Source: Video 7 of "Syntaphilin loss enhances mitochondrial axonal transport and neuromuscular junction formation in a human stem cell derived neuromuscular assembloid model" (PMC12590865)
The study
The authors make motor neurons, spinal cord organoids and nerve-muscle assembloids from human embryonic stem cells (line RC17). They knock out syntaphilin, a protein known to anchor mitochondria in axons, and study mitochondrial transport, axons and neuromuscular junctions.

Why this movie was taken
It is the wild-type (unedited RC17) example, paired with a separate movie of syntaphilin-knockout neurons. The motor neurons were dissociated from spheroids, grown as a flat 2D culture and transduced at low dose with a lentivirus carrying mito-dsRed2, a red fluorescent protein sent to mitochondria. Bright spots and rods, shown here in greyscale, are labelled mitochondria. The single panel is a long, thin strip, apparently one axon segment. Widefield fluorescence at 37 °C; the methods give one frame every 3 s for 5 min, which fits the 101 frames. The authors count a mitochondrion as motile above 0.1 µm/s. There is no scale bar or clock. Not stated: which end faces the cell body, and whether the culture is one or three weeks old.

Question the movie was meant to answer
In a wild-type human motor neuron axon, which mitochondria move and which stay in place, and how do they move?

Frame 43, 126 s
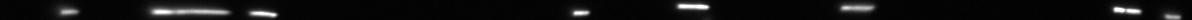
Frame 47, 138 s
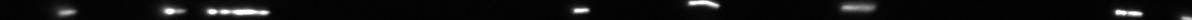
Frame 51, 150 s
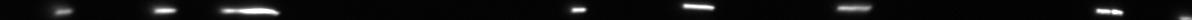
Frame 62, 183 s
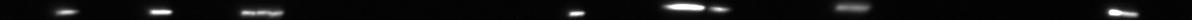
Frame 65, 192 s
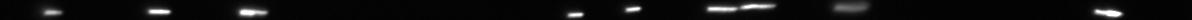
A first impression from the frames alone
A moving mitochondrion apparently leaves its rear piece on a parked one. Seen: the newcomer stalls, its rear swelling draws apart behind a nearly dark gap at 144 s, then closes up on the joint signal by 150 s. The rod that departs is shorter. By the earlier measurements it carries about 30% less signal, while the rod left behind gains about as much as the swelling held. Known: moving and stationary axonal mitochondria can fuse and divide. Inference: transport may deliver matrix to a parked site piecemeal, so an organelle classed as motile also feeds the stationary pool. Overlap without fusion remains possible.

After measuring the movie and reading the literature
Moving mitochondrion drops a piece beside another
Once in a five-minute movie of one human motor neuron axon, a moving mitochondrion stalled and went on about 30% dimmer, leaving its rear piece at a parked mitochondrion; the two could still be told apart half a minute later, and whether their contents ever mixed is untested.

Two tests this finding needs cannot be run on this movie: a membrane label or super-resolution to show whether the traveller was one mitochondrion, and a marked matrix to show whether contents mix. What follows is one event in one axon.

A parked mitochondrion gains mass from a passing one. The traveller arrives as a long rod and jams at the third parked mitochondrion it meets. While it is stalled its rear end rounds up and the signal ahead of that end falls over four frames almost to background. The front leaves to the right; the rear does not. Of six parked rods this traveller met and that could be weighed, only this one kept extra signal.

The masses agree. About 65k grey units arrive, the rear piece holds about 18k, and about 43k departs. The parked site gains 16k over its bleaching trend, or 15-19k across every bleach rate fitted here. Fourteen comparisons of ordinary crossings and separations give 0.97-1.05, and the measure detects a bead of under 4k. The observation stands.

Its cause is less certain. In transit the traveller shows no notch where the rear piece ends. A simulation shows that a dark gap of 2 pixels would have been visible, but two mitochondria in direct contact would not have been told from one. Division is the better guess, not a demonstration.

The first reader's inference, delivery of matrix into the parked organelle, is not shown. At 177-183 s the complex stretches and a notch divides it into 17-18k and 29-31k, nearly the masses of the rear piece and the original rod; no parked rod does this in 192 frames. That suggests two bodies side by side. The notch is deep in only 3 of 19 frames, and at 228 s another dip splits the complex near its middle, which does not fit. Later the object is steady and more even, so late fusion remains possible. A small bead leaves at 240 s; an excess of 6-14k, depending on the bleach rate, is still there at 300 s.

In the knockout movie, 0 of 8 weighed encounters show a gain. One axon each supports no comparison.

The source paper does not describe the event; its analysis sorts tracks by mean speed, and its printed wild-type kymograph does not look like this axon. The nearest known work is in fly motor axons, where 27 of 35 fusion and fission events joined moving and stationary mitochondria; fusion of a motile with a stationary mitochondrion is also filmed in cultured motor neurons. What is left as new is small: one weighed drop-off in a human axon, in which the added part is still distinguishable half a minute later.

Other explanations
1. Two touching mitochondria travelled together and the rear one stopped (about 30%). For: fits the masses and a check's zero-gap simulation. Against: a visible gap is excluded, and several constrictions develop only in the stall.
2. The rear piece later fused with the parked rod by 300 s (about 25%; under 10% before 183 s). For: steady 36-38 px object from f81, only a small bead lost. Against: a weak dip at x=244-247 recurs in f84-100 with about 11-15k to its left, but most such dips lie near the control range (control minimum 0.90), so neither side wins.
3. All three fused, then divided unevenly (about 10%). Against: masses match the pre-contact parts. For: f77's even split is not the original proportion.
4. Identity swap: parked rod plus rear piece left, front stayed (about 7%). Against: leaver 43.5k fits the front (about 46k) better than rod + piece (about 50k); margin a few k.
5. Focus, bleaching, saturation (under 5%). Against: neighbour r2 gives 0.99 over the same frames; gain holds at every bleach rate tested. Clipping does affect the total during f47-52, so those sums are lower bounds.
6. Simple overlap with the whole piece leaving later: the one bead that left is 3.7-3.9k against about 18k, so not within this movie; departure after 300 s is unknown.

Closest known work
Nearest: PMC4705540 (opened), Drosophila larval motor axons: 27 of 35 fusion/fission events were between stationary and moving mitochondria, with size exchange, backed by abrupt recovery after bleaching in which passing movers deliver signal. Same: size passes between a mover and a parked organelle. Left as new: one weighed case in a human motor axon where the added part can still be told apart 30-36 s after contact.
PMC3368829 (opened), cultured spinal motor neurons: a motile organelle fuses with a stationary one, with photoconverted label.
PMC8216566 (opened), model: parked mitochondria served by transient fusion or by stopping and restarting.
PMC4798454 (abstract, opened): one contact in 14 ends in fusion in cortical neurons.
Liu 2009 and Cagalinec 2013 are cited in a check, not opened.

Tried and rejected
Correction: my first version said 16 control comparisons; the list in a check holds 14. First import failed. 'Swelling leaves intact' tested with the bead at f81: too small. That bead pauses on the next rod (f84-87), which then returns to its level as a similar dim spot appears beyond at f89: a likely overlap without retention. Sums in a check during crossings include the passing object; r4's 1.843 in a check is contaminated. The f46 traveller sum, 71.4k, is inflated by its neighbour. My earlier statement that three quarters or less of the gain remains depends on the bleach rate: 6.0-14.3k at f101. The right-hand docking (r7) was not resolved into parts. No scale bar, so no micrometres.

